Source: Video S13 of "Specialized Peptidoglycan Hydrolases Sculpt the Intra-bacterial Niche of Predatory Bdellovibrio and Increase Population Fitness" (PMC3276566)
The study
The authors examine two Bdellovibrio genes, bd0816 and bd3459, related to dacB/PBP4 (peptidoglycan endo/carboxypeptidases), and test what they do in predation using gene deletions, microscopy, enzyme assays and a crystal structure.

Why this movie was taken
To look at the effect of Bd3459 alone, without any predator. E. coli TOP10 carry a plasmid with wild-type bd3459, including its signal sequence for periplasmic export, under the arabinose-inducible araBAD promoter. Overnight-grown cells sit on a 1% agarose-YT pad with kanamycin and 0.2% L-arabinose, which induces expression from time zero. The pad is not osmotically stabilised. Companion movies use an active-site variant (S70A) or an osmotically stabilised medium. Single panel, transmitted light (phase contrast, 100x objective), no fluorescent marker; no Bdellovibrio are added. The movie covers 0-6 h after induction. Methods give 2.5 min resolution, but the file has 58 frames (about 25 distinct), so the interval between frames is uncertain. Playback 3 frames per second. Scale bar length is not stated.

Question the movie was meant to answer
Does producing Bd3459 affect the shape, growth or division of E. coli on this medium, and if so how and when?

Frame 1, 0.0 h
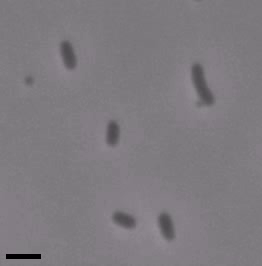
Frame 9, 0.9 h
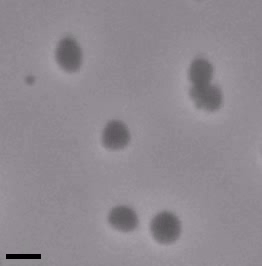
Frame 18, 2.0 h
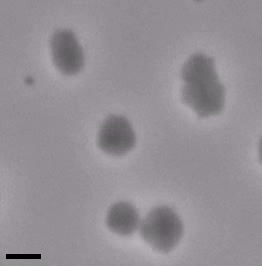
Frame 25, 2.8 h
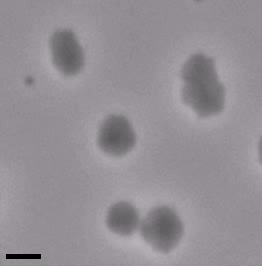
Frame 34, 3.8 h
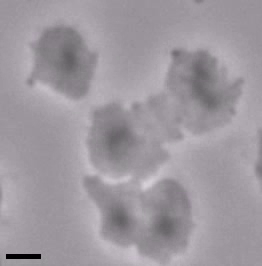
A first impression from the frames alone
The dark core of each spread cell lies where its original rod lay, and in the long cell it keeps the rod's orientation. Seen: from about 2.9 h each flattened cell has a dark core, and by eye each core stays within about a rod width of the starting rod's position even when the margin spreads lopsidedly. At 3.8 h the long cell's core is an oblique streak roughly along its first axis, although the cell had been a broad blob at 2.0 h. The lone cell's core is also elongated, close to its old axis. A thickest-point explanation alone would put the core at the centre of the spread body, but several cores are off centre. Inference: the rod may have left a lasting pocket in the agar where cytoplasm stays deep, or a remnant of old, more resistant sacculus or a condensed nucleoid may stay anchored there. The earlier notes say only that cores lie near the former bodies.

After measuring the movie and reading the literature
Spread wall-damaged cells keep dark cores in place
In five E. coli cells whose walls were being cut, the cell spread into a thin, lopsided sheet while a dark centre stayed where the cell first sat, but this film cannot tell whether that centre marks the original rod or the rounded cell it became.

What the claim needs and this movie cannot give comes first: no height, wall or DNA label, no test for a dent in the gel, and only five cells in one field. Cause and mechanism are untested.

E. coli making the Bdellovibrio wall-cutting enzyme Bd3459 swell into compact bodies and then spread into thin, ragged sheets. The first reader noticed a dark core in each sheet where the rod began, and said that the long cell's core keeps the rod's direction.

The position largely holds. In three late images, 13 measurements on five cells put the core a median 2.9 px from the starting rod, 8.7 px from the middle of the body and 8.2 px from its deepest interior point; a rod is about 12 px wide. The rod is nearer than the middle in 12 of 13 and than the deepest point in 11 of 13, and moving the hand outlines by 4 px changes little. Drift is small. Against this, the middle cell fails at frame 51 and the long cell at frame 26.

Memory of the rod itself is not supported. The 2 h rounded body fits equally well: the rod is nearer in 6 of 13, and the middle cell's core follows the rounded body in all three images. Direction is clear in two of five cells, and both were still elongated along that axis at 3 h, so the long cell's "broad blob" had not lost it.

The movie is thinner than it looks: eight images, probably hourly, padded with repeats. Fig 6A shows that frame 9 is 2 h and frame 43 is 6 h.

The simplest account, inferred from phase darkness, is a thick old cell body with sheets spread round it. A gel dent, an adhesion point or a wall remnant could also hold it there. The lower-right core speaks against a permanent thick body: it fades to 18.6 grey levels and is back at 54.0, although a faint patch stays at its site meanwhile. Image order and transient contrast loss are not excluded.

The stabilised movie S15 does not repeat the pattern clearly, and its cells shift together at the end. The inactive-enzyme movies do not spread.

The source paper shows the cores in Fig 6A but does not describe them in the passages read; Figure S8 is a protein gel. The nearest general idea in print is a membrane bulge beside a remaining cell body. What is left as new is a small measurement of position.

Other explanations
1. Lasting dent in the agarose (about 15%). For: fixed site under lopsided sheets; the lower-right core returns within 1.4 px. Against: no dent is seen; after the long cell lyses, darkness at its rod centre is only 0.5-3.3, with up to 15-17 within 8 px, where there is debris; an empty pocket could match the gel, so this is weak evidence.
2. Old wall remnant or adhesion point (about 12%). For: fixed site. Against: no label; after lysis the long cell leaves scattered debris and no visible rod-shaped shell, though unlabelled wall would be hard to see.
3. Condensed nucleoid (about 5%). For: compact, persistent. Against: no DNA label; nucleoids are usually paler than cytoplasm in phase contrast (established knowledge).
4. Middle or deepest point of the present body (about 5%). Against: rod closer in 12/13 and 11/13. For: it fits the middle cell at frame 51 and the upper S15 cell at frame 34.
5. Artefact (about 3%). Against: little drift; phase shade-off would lighten wide centres (established knowledge). Hand outlines were unblinded, but a 4 px jitter does not change the result. Repeated frames leave three late images.

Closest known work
Nearest opened paper: PMC3276566, the source (passages opened; Fig 6A). Same cells, cores visible. Left as new: only the measurement that cores stay at the first site under lopsided sheets, in 5 cells of one field.
PMC4686830 (passages opened): same enzyme and pad type; cells round, swell and burst, damaged cells merge after 4 h; no core position in passages read.
PMC8372035 (passages opened): E. coli under beta-lactam; membrane bulge beside a remaining cylindrical body, the nearest general idea; no flattened cells with tracked cores in passages read.
PMC4471898 (passages opened): walled E. coli squeezed into pancakes; no fixed core in passages read.
PMC6463199 (passages opened): giant E. coli protoplasts; no site memory in passages read.
PMC5253354 (passages opened): Pseudomonas forging furrows in soft substrate; active motility, different organism.
PMC4208374 (passages opened): E. coli between glass and agarose; allows plastic gel deformation and adhesion as possible factors; no wall-damaged cells.
PMC3877235 (not opened, listing): wall-less bacteria reshaped in agarose chambers.

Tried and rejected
Whole-frame registration was dominated by the scale bar. First spot box missed the spot; redone in a check. Automatic outlines cut merged cells badly at frames 34-51; redrawn by hand. I first left out the faint lower-right cell at frame 43; added in a check with an uncertain outline, and the result held. Outline jitter of 4 px: result held. Rod-specific memory tested against the 2 h body: 6/13, not supported. Order of frames 43 and 51: not settled by correlation. Long-cell ghost at frames 43 and 51 was left out of the counts because it had lysed.

